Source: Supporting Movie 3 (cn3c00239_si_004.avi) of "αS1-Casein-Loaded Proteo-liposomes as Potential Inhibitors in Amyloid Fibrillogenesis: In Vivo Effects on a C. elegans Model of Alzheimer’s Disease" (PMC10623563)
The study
The authors load the milk protein α-s1-casein into large unilamellar lipid vesicles ("LipCas") and test it on a C. elegans model of Alzheimer's disease (AD): strain CL2120, which expresses human Aβ 3–42 peptide in muscles and also carries mtl-2::GFP.

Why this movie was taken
It is an example of the thrashing assay on AD animals given the higher LipCas dose (HC: 0.8 nM casein, about 42 µg/mL lipid). Worms were treated in liquid from egg to young adult, then moved to fresh food plates each day for 3 days. For filming they were placed in 7 µL of M9 buffer in a clock glass, left for 5 min and recorded for 30 s. A thrash is each change of direction relative to the body's long axis. Single transmitted-light view; the orange tone is not a marker and no fluorescence is shown. No scale bar or clock. Companion movies show mock-treated wild-type and mock-treated AD animals.

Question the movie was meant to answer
How do AD-model worms given this treatment move in liquid?

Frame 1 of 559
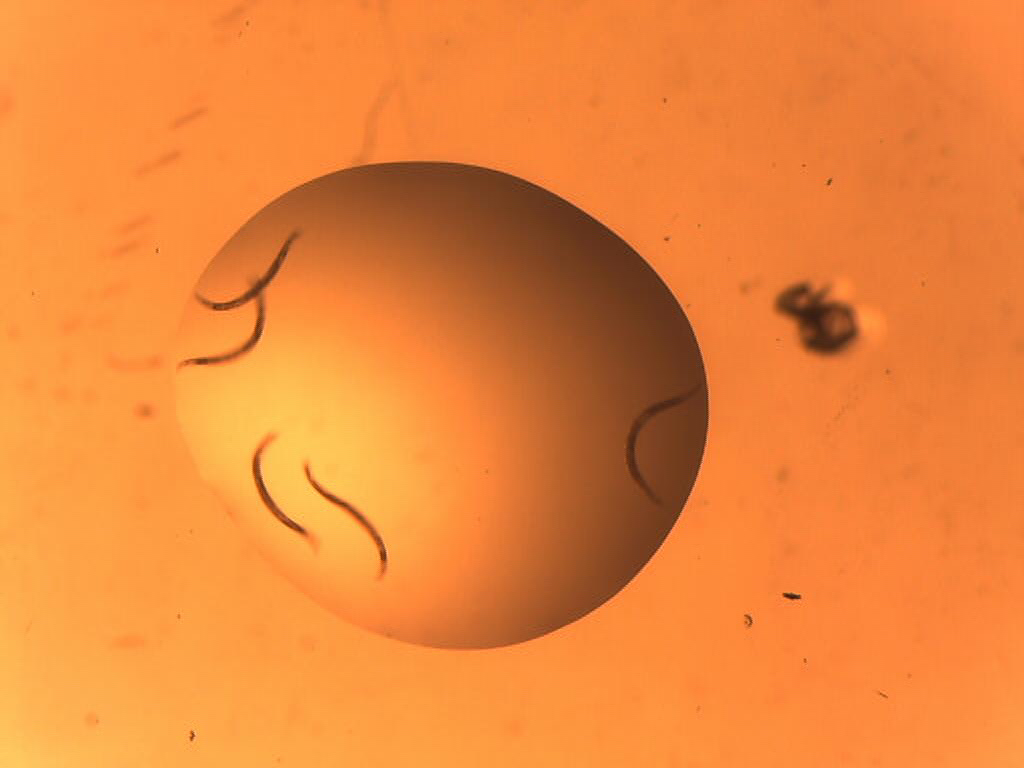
Five *C. elegans* adults are held by surface tension in a drop of M9, where swimming depends on the neuromuscular system. Dorsal and ventral body-wall muscles pull against a pressurised, elastic body. As known from other work, cholinergic motor neurons contract one side while GABAergic neurons relax the opposite side, and proprioceptive feedback helps carry the bend along the body. In liquid the low resistance favours long, C-shaped bends that flip quickly from side to side, and each flip counts as a thrash.

In this strain the muscle cells themselves make human Aβ, whose aggregates are thought to impair contraction and, in related strains, lead to progressive paralysis. The assay therefore asks how well muscle still performs after casein-liposome treatment; it does not show Aβ, and the intestinal mtl-2::GFP is not imaged.

At this moment all five bodies are curved rather than rod-straight. Four hold a broad single bend and one a shallow S, perhaps caught between opposite bends. Some tips are smeared while the midbody is sharp, which suggests the ends are sweeping, though they may simply lie out of focus. Two worms touch or cross near the drop's edge. Posture alone cannot give thrashing rate, or separate active bending from a fixed curl.

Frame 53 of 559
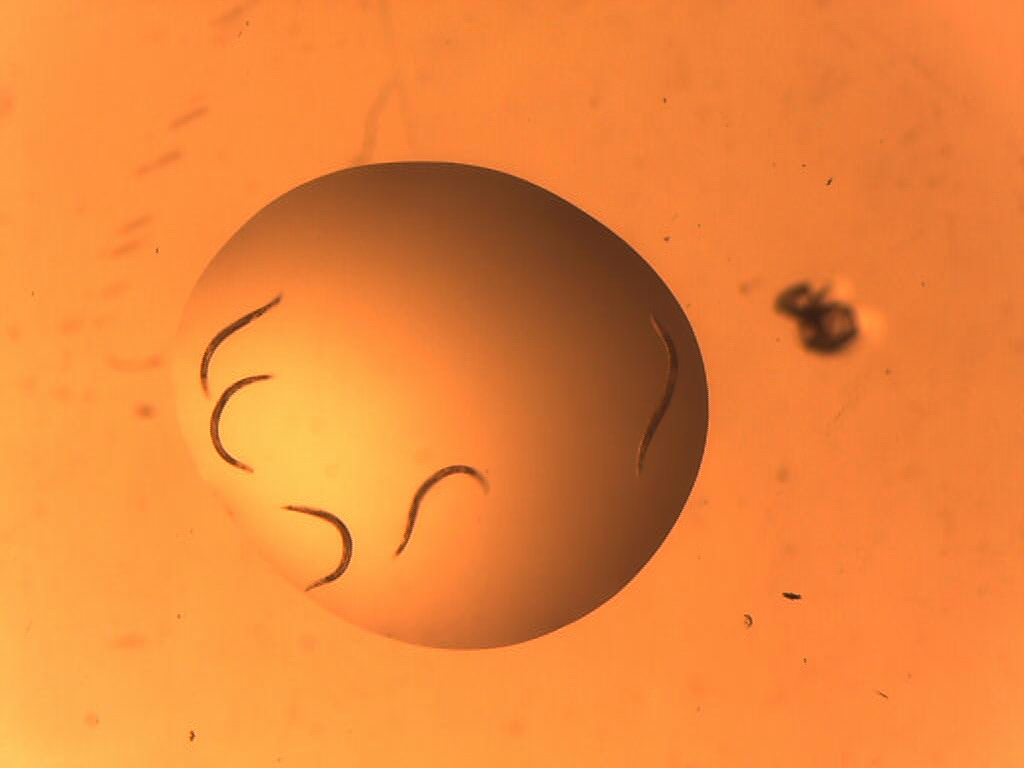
All five worms are actively thrashing, which settles the earlier doubt about fixed curls: each body bends one way and later the opposite way, so muscle on both sides can still shorten and relax in turn. The worm near the far edge changes bend about nine times in these 53 frames and the central worm about ten, roughly 3.3 direction changes per second if the 559 frames span 30 s. One of the lower pair carries a tight hook near one end, then flips into a deep inverted U, probably by strong local contraction with the opposite side relaxed. Each bend starts at one end and reaches the other a few frames later, so a wave of contraction travels along the body rather than the whole worm flipping at once.

The worms are out of step, suggesting each follows its own motor rhythm, and the crossed pair has separated for the moment. They travel little, as expected for thrashing in a small drop. Aβ-expressing muscle therefore remains functional here, but crediting LipCas needs the mock-treated AD worms.

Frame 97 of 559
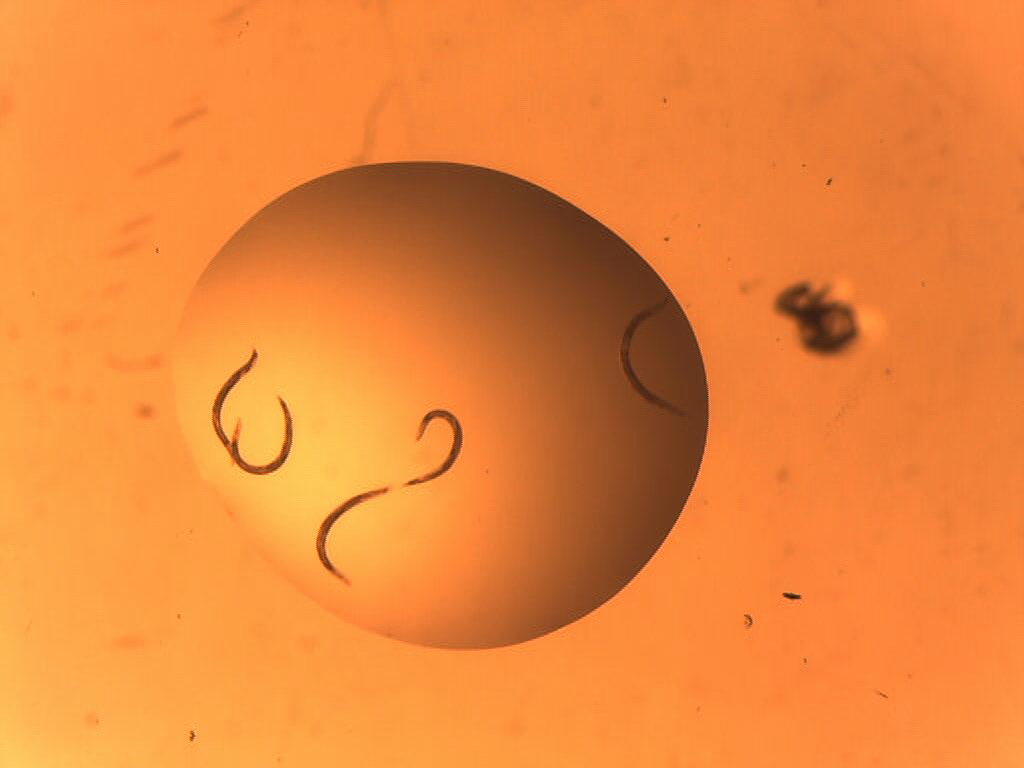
All five worms keep thrashing, with no pause or lasting curl, so the motor circuit and the Aβ-expressing muscle are sustaining repeated contract-relax cycles. Their rates now diverge. The central worm still reverses every 5 or 6 frames, about 3.4 direction changes per second if the 559 frames span 30 s. The lone worm on the opposite side slows from a 10–13-frame cycle to one of 16–17 frames, about two changes per second, and the uppermost worm of the left-hand pair slows from about 12 to 16. A full cycle still bends each body strongly both ways, so this looks like a change of rhythm rather than weak contraction; settling after transfer or early tiring are both possible.

The central worm passes through a nearly straight, shallow S before curling one end into a tight hook while the rest stays straighter. Bending is therefore uneven along the body, as expected if muscle activation travels from segment to segment.

The left-hand pair touch or overlap, part and meet again, yet both keep alternating. Contact does not visibly stop the rhythm, though it may deform a bend.

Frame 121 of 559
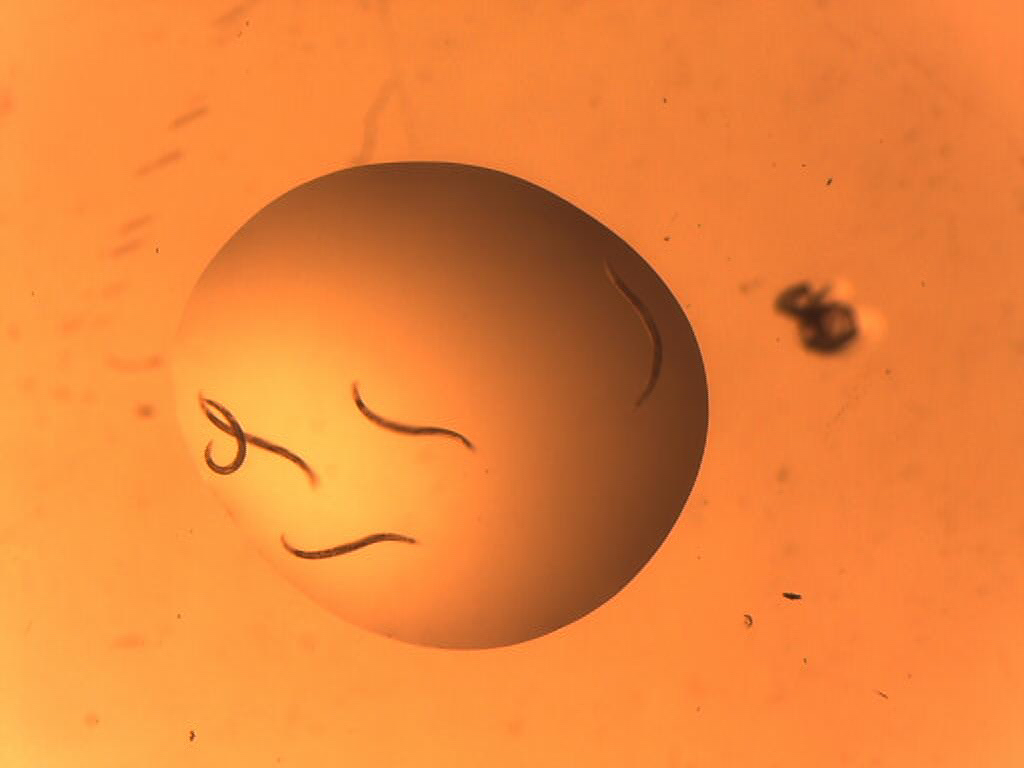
All five worms keep their motor rhythm going, and the bends recur regularly. The lone worm near the far edge returns to almost the same C after 16–17 frames, having bent fully the other way in between. If the recording fills 30 s, a cycle takes just under a second, or a little over two direction changes per second. The lower worm of the left-hand pair repeats its U in about 12 frames and the central worm cycles in about 11, so both run faster. This difference supports separate rhythms, each probably set by that worm's own motor circuit and proprioceptive feedback.

The central and lowest worms are now shallow S shapes, but both were strongly arched just before. They are probably passing between opposite bends as contraction shifts along the body, rather than weakening. The left-hand pair stays crossed or touching, and by frame 118 one of them has tucked an end into a deep hook under its neighbour, which goes on sweeping from side to side; contact still does not stall Aβ-expressing muscle.

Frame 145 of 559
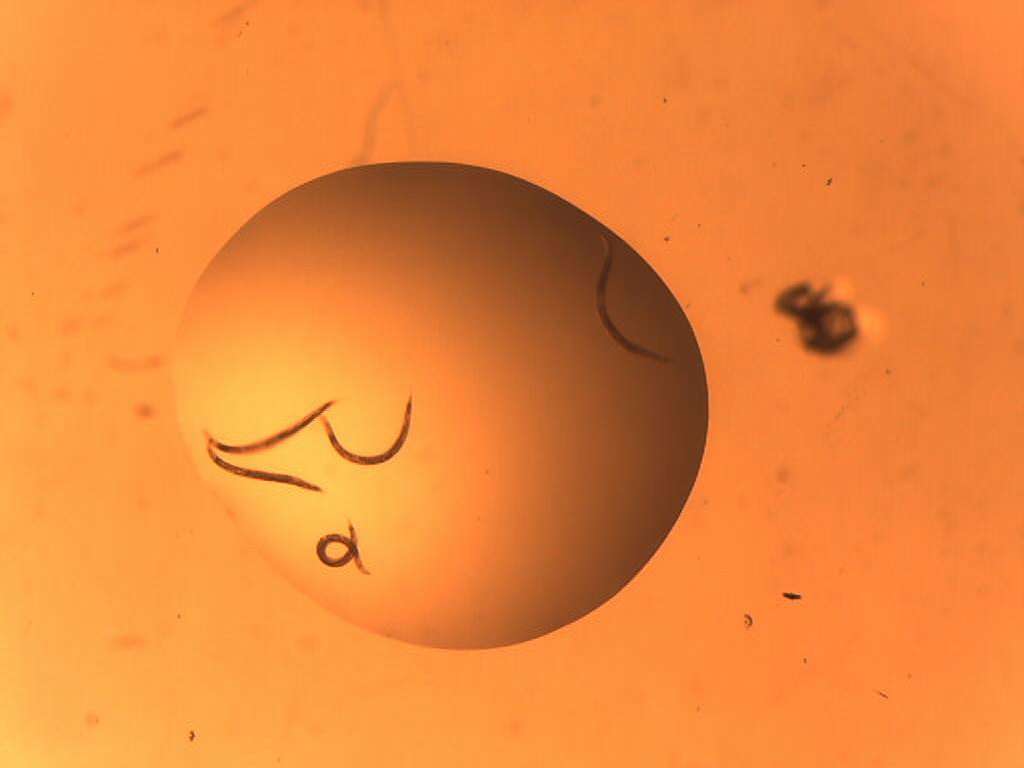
The lowest worm has broken off its alternating rhythm and made a deep, one-sided turn. Its shallow S became a C, then a hook and finally a closed loop, without reversing in any frame for more than 20 frames, just over a second if the recording fills 30 s. Muscle along one side is probably staying contracted while the other stays relaxed. The free tip crosses the body and slides out beyond it, so the worm is still moving rather than locked. This resembles the omega-like turns *C. elegans* uses to reorient, but a transient coiling defect from Aβ-expressing muscle remains possible; whether it reopens promptly will help. While coiled, it adds no thrashes.

One worm of the left-hand pair coils too: its hook closes into a ring at frames 126–132, opens into a loop by 134–136 and is a shallow U by 138, while its neighbour keeps bending from side to side across it. That coil therefore released within about half a second, and by frame 144 both lie nearly straight, touching at one end.

The others keep reversing. The central worm repeats both opposite bends every 11 frames, about 3.4 direction changes per second, while the far-edge worm keeps its 16–17-frame cycle, strengthening the case for separate rhythms.

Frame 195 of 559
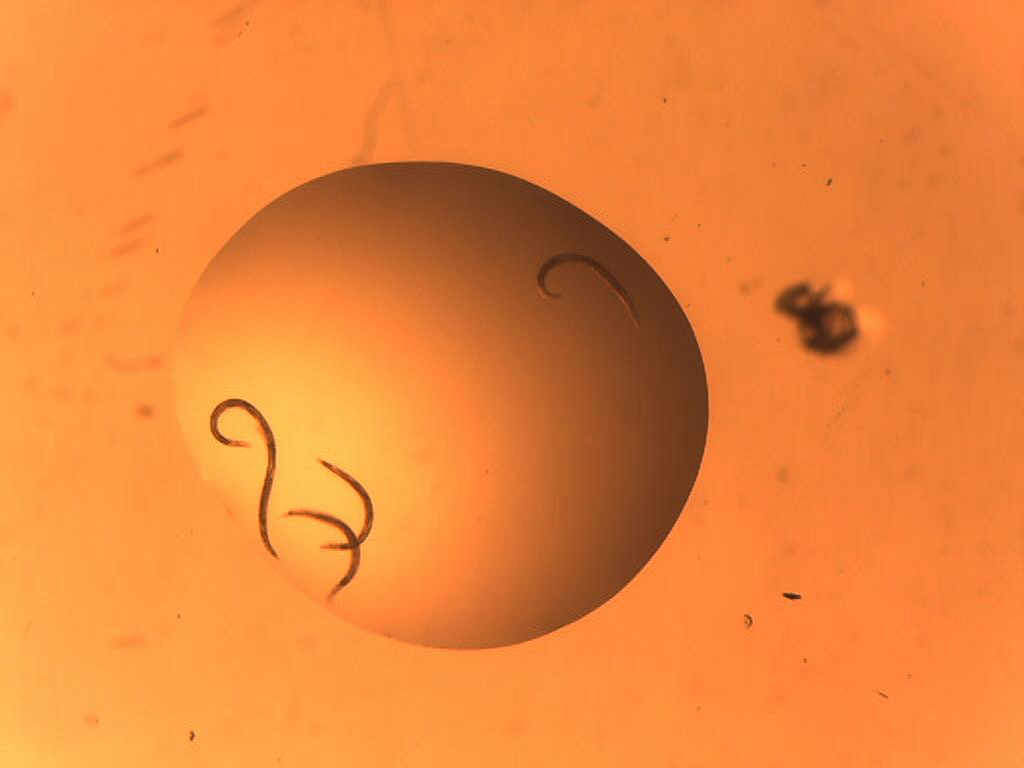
The lowest worm has come out of its coil and is bending both ways again, so its muscle was not locked in contraction. It loosened into an open C, wound into a tighter ring for at least 8 frames, uncurled from one end and passed through an S into a broad C. This bout lasted roughly 3 seconds if the recording fills 30 s, and the recoiling makes a single brisk omega turn less likely. Repeated turning or a mild coiling defect both remain possible.

The far-edge worm now breaks its 16-frame cycle too. Starting beside the drop's edge, it deepens a one-sided bend almost into a ring over about 16 frames, then opens and hooks again, lying further inward. This is probably a reorienting turn, perhaps prompted by the boundary.

The central worm still reverses, but now crosses the lowest. The left-hand pair keeps bending while entangled; the long S there is probably both worms overlapped end to end, too long for one animal.

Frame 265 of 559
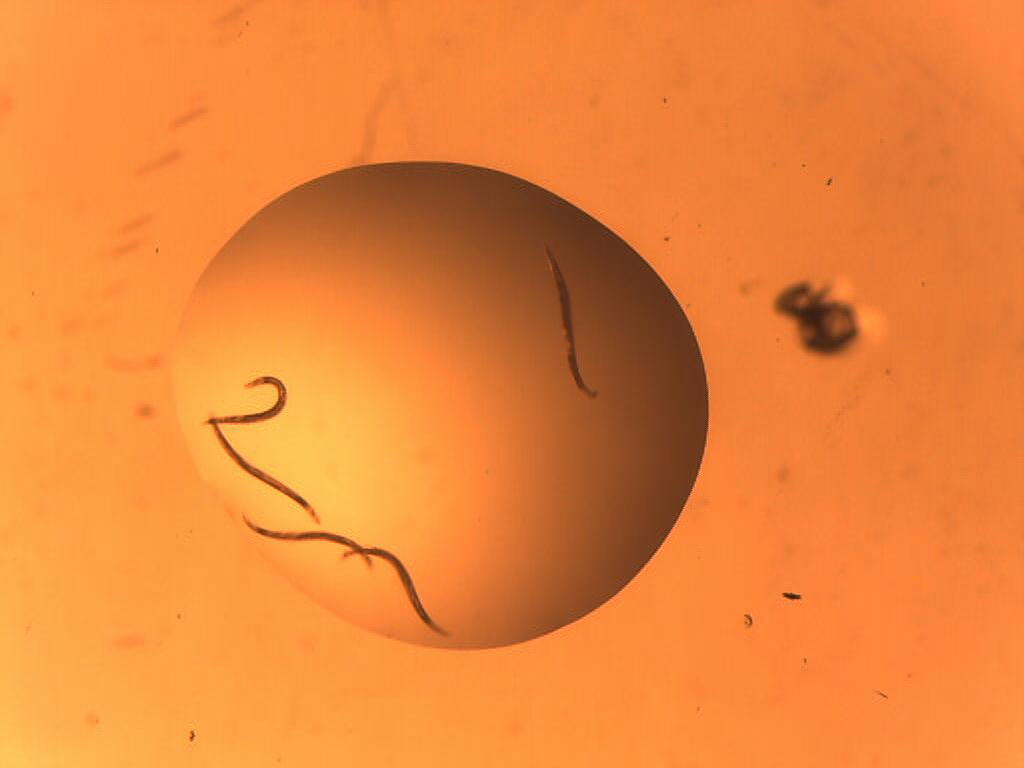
The far-edge worm's motor output is now one-sided: its midbody does not reverse in any frame from about 154 to 262, almost 6 seconds if the recording fills 30 s. The curve tightens into a ring (about 200–213), opens, closes into a ring again (227–238), opens, makes a deep C (255–256) and then nearly straightens with its long axis turned inward from the boundary. Each curl begins at one end and passes toward the other, and the curls come 19–29 frames apart, so this looks like a train of reorienting turns on the same side, driven by unequal dorsal-ventral activation, rather than one held cramp. The straightening shows that the contracted muscle can still relax. During this time the worm adds almost no thrashes.

The left-hand pair coils into a shared knot, then works loose until the two touch only at their ends. Both keep changing shape, so entanglement distorts their bends without halting them.

The central and lowest worms also uncross, separate briefly and touch again. One slides along the drop's edge in repeated shallow S shapes; this could mean weaker bending, but a roughly 12-frame rhythm would repeatedly show the same phase, and its smeared ends suggest it is still sweeping. None of the five has become paralysed.

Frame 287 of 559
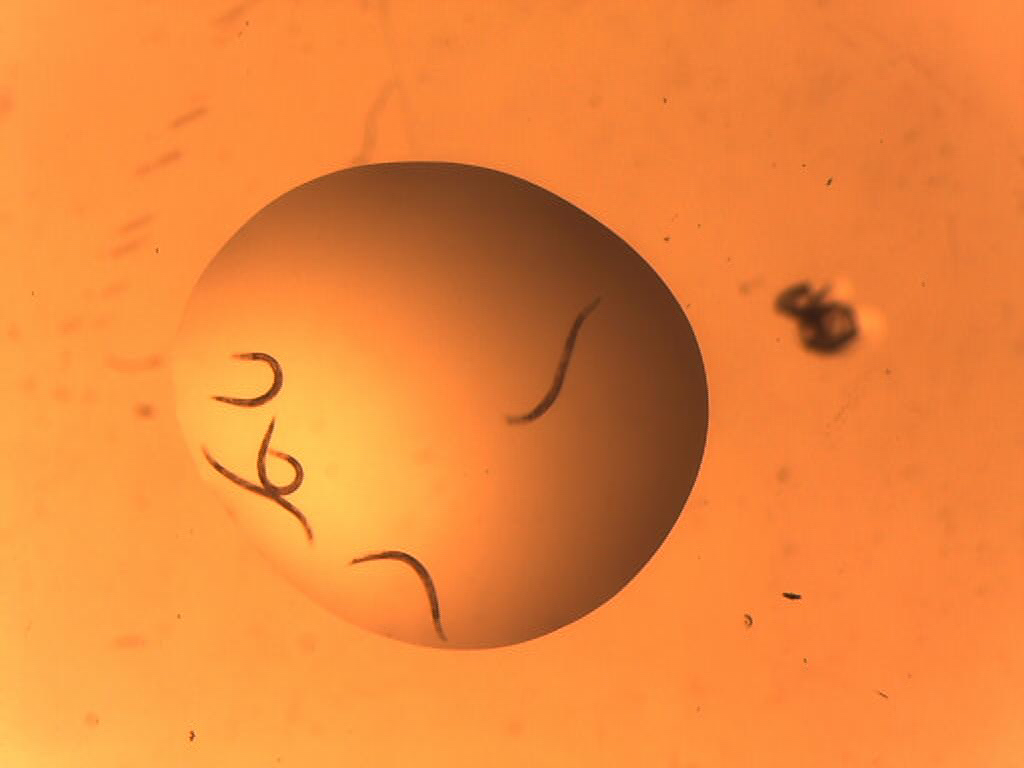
The far-edge worm now makes what looks like a complete omega turn. One end, probably the head, hooks; the bend deepens into a loop and shifts toward the other end, and the body unwinds into a shallow S with the leading end pointing back roughly where it came from. It takes about 22 frames, just over a second if the recording fills 30 s. This ordered sequence supports a reorienting turn over a coiling defect in this worm. In crawling worms, coiled turns are likewise a head-curvature pulse that travels down the body on top of the ordinary body wave (PMC5030097).

The lowest worm repeats its opposite arches about every 12 frames, about 3.1 direction changes per second. Its neighbour along the drop's edge makes deep bends both ways, with its shallow S recurring about every 11 frames, so the earlier shallow shapes were a repeated phase rather than weak contraction.

The left-hand pair has separated. The upper alternates between hooks and a nearly straight or shallow S posture, while the lower curls into a ring across the edge worm and stays coiled. Whether it uncurls as cleanly will help separate turning from a coiling tendency.

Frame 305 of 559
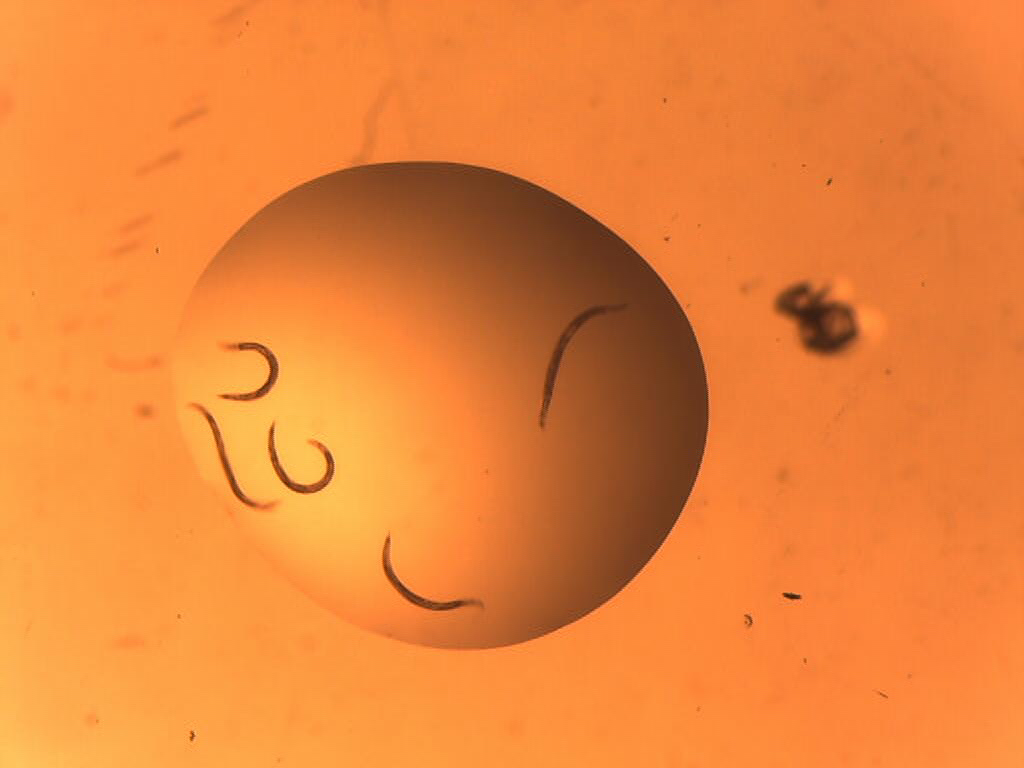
The coiled lower worm of the left-hand pair releases its contraction quickly and reverses, which argues against a persistent coiling defect. Its ring opens to a U within 3 frames, straightens by 6 and bends the opposite way by 9, about half a second if the recording fills 30 s. It then curls deeply toward the original side again, so that side may simply bend more strongly. Its brief crossing with the edge worm leaves some doubt about which is which.

The upper worm shows the clearest asymmetry, alternating a deep U with only a slight opposite curve over about 18 frames. Unequal dorsal-ventral drive, as in turning, probably explains this, but weaker muscle on one side is possible.

The far-edge worm resumes alternating after its omega turn, repeating its posture in about 15 frames, close to its earlier rhythm. The lowest and edge worms repeat theirs in about 12. Turning therefore interrupted the swimming rhythm without lastingly changing it, and Aβ-expressing muscle still shows no obvious fatigue.

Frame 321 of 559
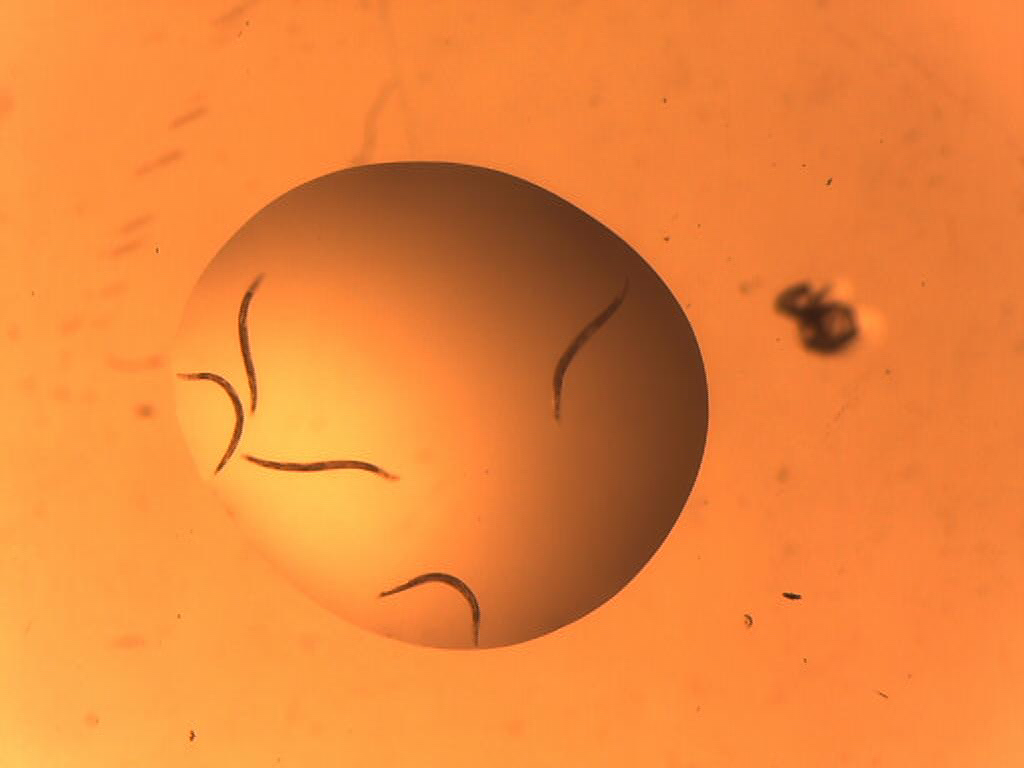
The lower worm of the left-hand pair coils again on the same side, so the deep curl is a recurring habit in this animal. Its hook closes into a ring at one end while the rest stays straighter, holds for about 8 frames, then unwinds to a nearly straight shape in 5 (under 0.3 s if the recording fills 30 s). One end swings out fast enough to smear, leaving the body pointing away from the drop's edge. Muscle therefore relaxes promptly, but no opposite bend has followed yet. Repeated turning with one-sided motor drive seems likeliest; a mild coiling bias is still possible.

The other four keep reversing. The lowest worm repeats both arches every 11 frames, showing no slowing. The upper worm still bends deeply one way and slightly the other, but now cycles in about 11–13 frames, so the earlier 18-frame figure was not its fixed period. The far-edge worm cycles in about 13, slightly faster than before: its rhythm has fully recovered after turning.

